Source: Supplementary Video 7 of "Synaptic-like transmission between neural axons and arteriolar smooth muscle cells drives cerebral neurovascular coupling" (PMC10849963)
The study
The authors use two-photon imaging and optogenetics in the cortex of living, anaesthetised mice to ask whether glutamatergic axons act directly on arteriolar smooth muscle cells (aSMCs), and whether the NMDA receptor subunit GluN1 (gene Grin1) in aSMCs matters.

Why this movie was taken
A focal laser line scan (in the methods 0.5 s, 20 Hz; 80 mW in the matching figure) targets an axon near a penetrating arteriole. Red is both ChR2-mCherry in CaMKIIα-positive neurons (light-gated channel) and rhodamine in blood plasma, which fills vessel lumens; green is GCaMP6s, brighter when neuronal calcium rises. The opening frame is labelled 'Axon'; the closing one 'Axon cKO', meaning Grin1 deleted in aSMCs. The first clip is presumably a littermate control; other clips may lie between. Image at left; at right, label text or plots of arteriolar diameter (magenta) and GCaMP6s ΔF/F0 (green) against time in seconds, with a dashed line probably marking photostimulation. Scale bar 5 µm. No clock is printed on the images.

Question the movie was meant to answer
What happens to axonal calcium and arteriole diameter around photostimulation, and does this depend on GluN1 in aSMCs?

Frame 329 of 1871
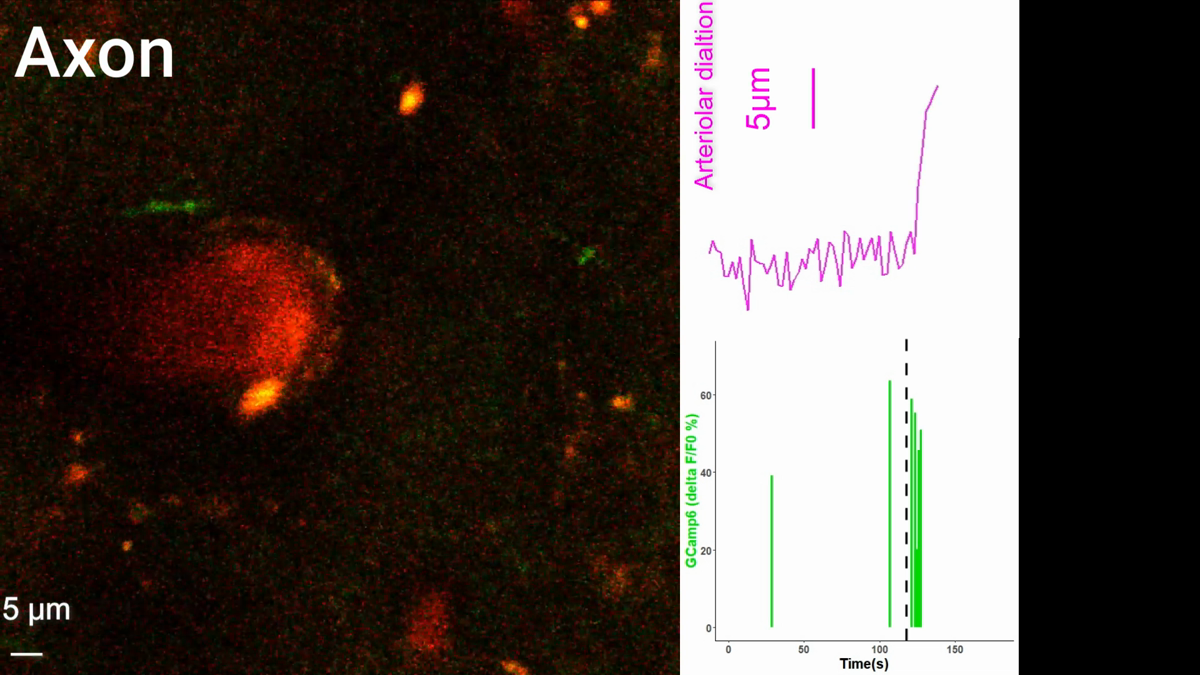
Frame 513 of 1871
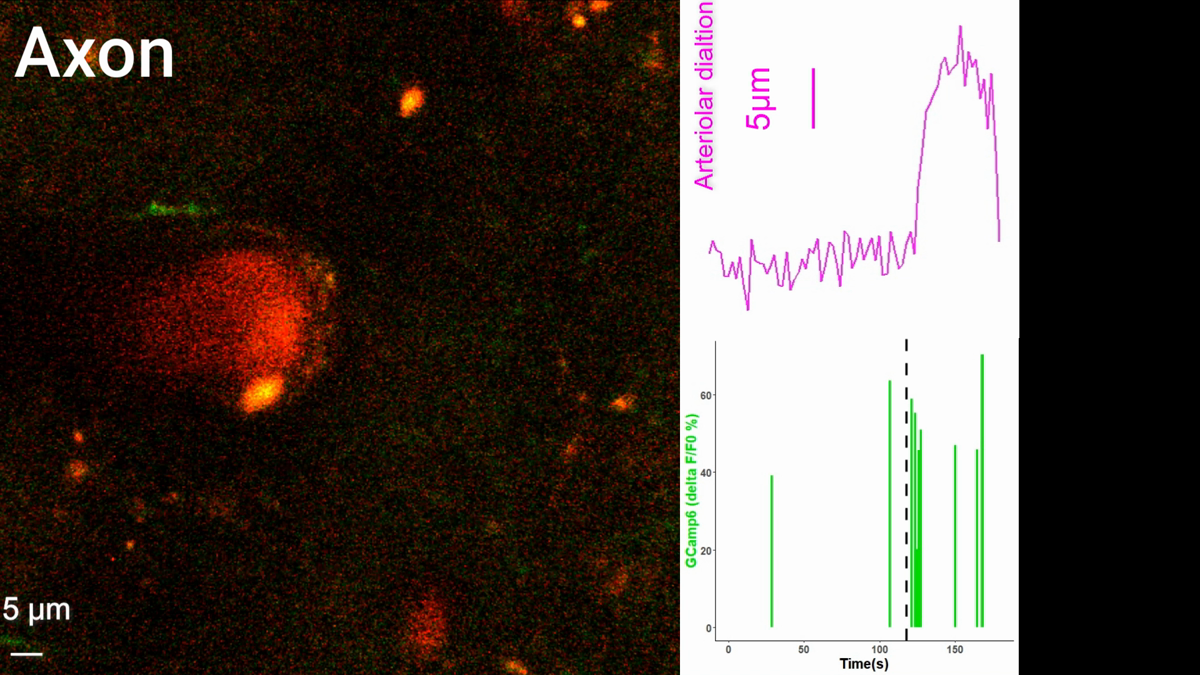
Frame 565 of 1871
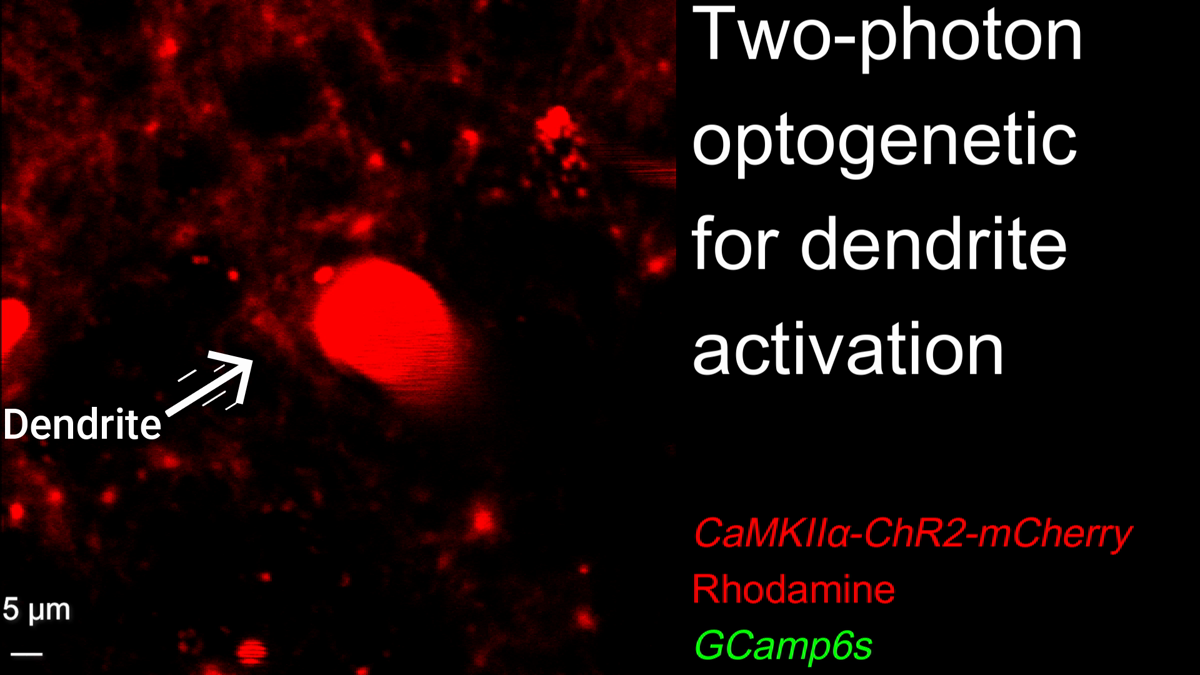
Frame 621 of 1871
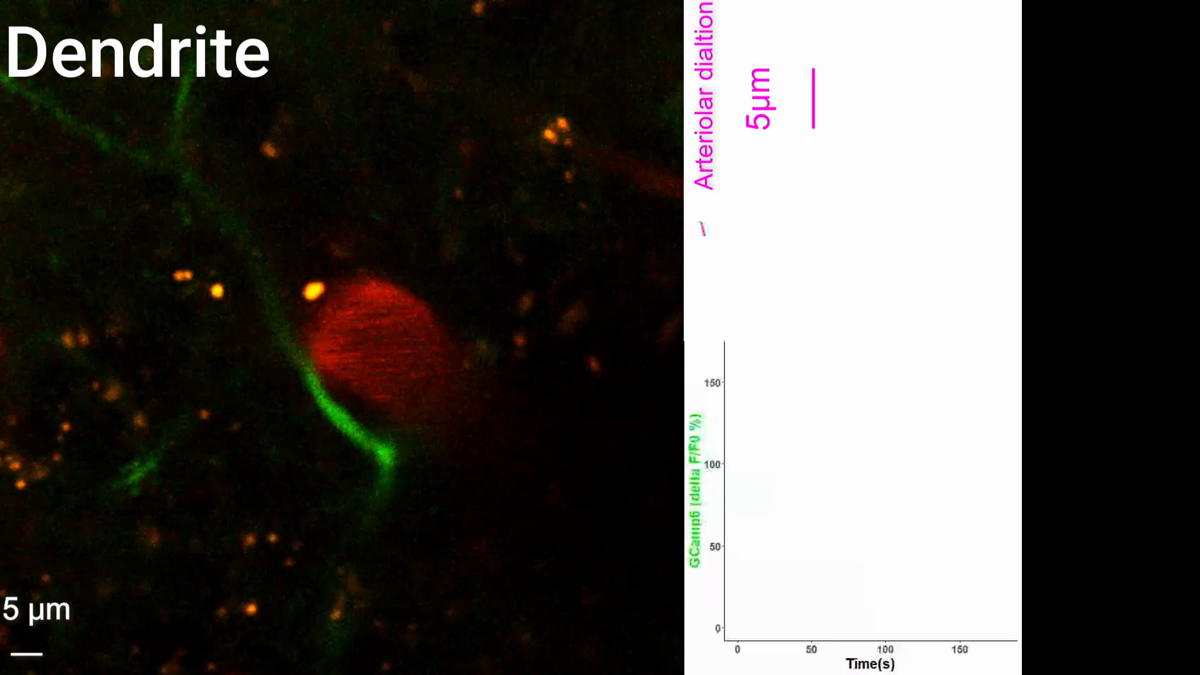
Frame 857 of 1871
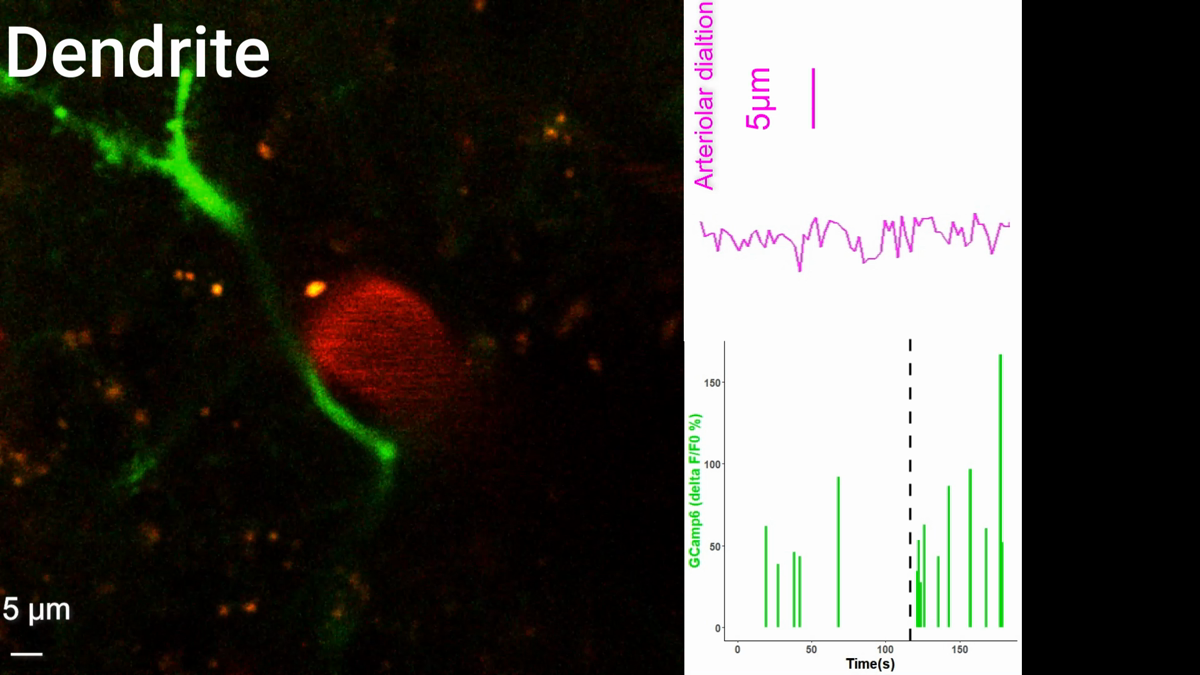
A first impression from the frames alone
A half-second stimulus leaves the axon lit for about a minute although the plots show only brief separate events. Seen: in both axon clips a fibre invisible before the light becomes GCaMP6s-bright within about 3–10 s and stays visible to the end, beyond or between the plotted bars. Known: GCaMP6s decays over seconds, so a minute-long signal needs continuing calcium entry, poor clearance or non-calcium fluorescence. Inference: options include persistent axonal firing, mitochondrial or store calcium release, calcium overload from the 80 mW scan, or a fluorescent photoproduct along the scanned line. The beaded, oblique fibre in the cKO clip argues somewhat against a simple burnt line. If this is injury-type calcium loading, the vascular response may not reflect physiological release.

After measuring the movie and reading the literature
Axons stay lit after a half-second pulse
In the two example clips of a laser-targeted axon, the fibre stays bright in the calcium channel until the recording ends, about a minute later, while the accompanying plots draw only separate brief events; the cause is untested.

The tests that would settle the cause (opsin-free axon, tetrodotoxin, calcium-insensitive excitation, a later look, raw traces) cannot be run on these files. What can be tested is the observation, and it holds in 2 of 2 axon clips, one axon each.

In control, the targeted axon is near background before light and about eleven times higher above background afterwards, in 18 of 18 live kept frames, about a minute by the plot axis. The region was chosen after the fact, so the size is inflated, but there is no return to baseline. In the Grin1 knockout clip the fibre is lit in 15 of 15 kept frames from 1813, including five after the last plotted bar, while fading. The later control frames are a freeze and do not count.

The control clip has one internal comparison. A single spontaneous flash at the same spot before light was as bright as the later plateau and gone one kept frame later, about 3 s. So neither averaging nor ordinary GCaMP6s decay explains the plateau there. The knockout axon offers no such comparison, and its field shifted slightly, so focus is a weaker exclusion.

An immediate burn is disfavoured: the first live images after light are dark or nearly so in both clips, and the rise is far less red than two autofluorescent puncta. But evidence also points the other way. Some bars are drawn while the axon is still dark, so the plot and image clocks disagree. Red did not rise in the spontaneous flash, the knockout rise is redder than a dendritic event, and the authors report excluding data with 'denatured', constantly bright GCaMP. Photoproduct therefore keeps about 20%.

My best reading, inferred at about 60%, is sustained axonal calcium converted to bars by event detection (AQuA is named in the Reporting Summary). Its source is untested: firing, continuing drive by the imaging beam, stores, poor clearance or laser-induced entry. The injury assay used frame scanning, not this line scan. Persistence is not clearly axon-specific: a dendritic branch and the soma also stay somewhat raised. No other opened movie tests it.

The paper reports activity potentiated for up to a minute and shows lit fibres and events to 60 s; its mean traces fall within about 20-30 s, so these examples may be atypical. Supplementary Figs 12 and 14 were unavailable. Prolonged axonal calcium after a brief trigger and irradiation-induced fluorescence are known. What remains new is small: in two example axons, the plotted bars hide continuous brightness. That is a caution about the stimulus, not evidence that the vascular response is unphysiological.

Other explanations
(a) Laser-induced calcium loading or membrane injury, about 20%, a subset of the reading above: for, 80 mW focal line at 20 us dwell, dark then plateau; against, no obvious swelling in one minute, cKO fibre already fading. Not tested by the paper's heat-injury assay, which was frame scanning judged at 24 h. (b) Denatured GCaMP or photoproduct, about 20%: for, the Reporting Summary excludes data where 'GCamp6 protein was denatured, resulting its intensity remained at a constant brightness', irradiation-induced fluorescence is known, the control spot is fairly flat (34-54), and red rises with green; against, dark first post-light images, red/green far below yellow puncta, cKO fading. (c) Focus or drift, about 10%: control field shift 0.4 px and the spot was already in focus at frame 225, but that vessel dilates; in cKO the puncta region shifted 6.5 px and its green 99.5th percentile fell from 162 to 115, so a focus change is possible there and no pre-light image shows that axon in green. (d) Averaging or repeated frames: excluded for the live control part (frame 225 event lasts one kept frame); freezes lengthen the apparent duration. (e) Remaining about 10%: display processing or unknown editing, given the mismatched clocks.

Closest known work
Nearest: PMC10849963 (source; opened): same axons, raised event frequency for up to a minute; left as new is only that 2 of 2 example axons stay continuously bright between and after plotted bars. PMC3857818 (opened): 1-min nicotine gives sustained, oscillating calcium along hippocampal axons for up to 30 min, needing IP3-receptor release; different trigger, dye and preparation. PMC4208781 (opened): endogenous fluorescence rises as a marker of multiphoton photodamage; label-free, cumulative over many scans. PMC5290324 (opened): light alone dilates arterioles without neuronal or astrocytic calcium; concerns the vascular readout only. PMC3240177 (search abstract only): persistent firing in distal interneuron axons after hundreds of spikes.

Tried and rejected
Temporal averaging as the cause (rejected in control: one-frame event at 225). Frozen frames as the cause (only part of the apparent control duration). Immediate burnt line (disfavoured, not excluded). Red/green at frame 225 as a bleed-through test: no red rise, about 1.5-2 SD below expectation in one frame, inconclusive and slightly unfavourable. Onset latency in seconds: dropped because plot and image clocks disagree. Axon-specific persistence: dropped, since one dendritic branch stays modestly raised (about 17 to 21.5) and the soma box remains above its pre-light level (about 15 to 30, then about 20-25 in live frames), using coarse boxes. Video 6: 47 of 64 bright regions stayed above baseline for >80% of the 80 mW block, but light was on throughout.

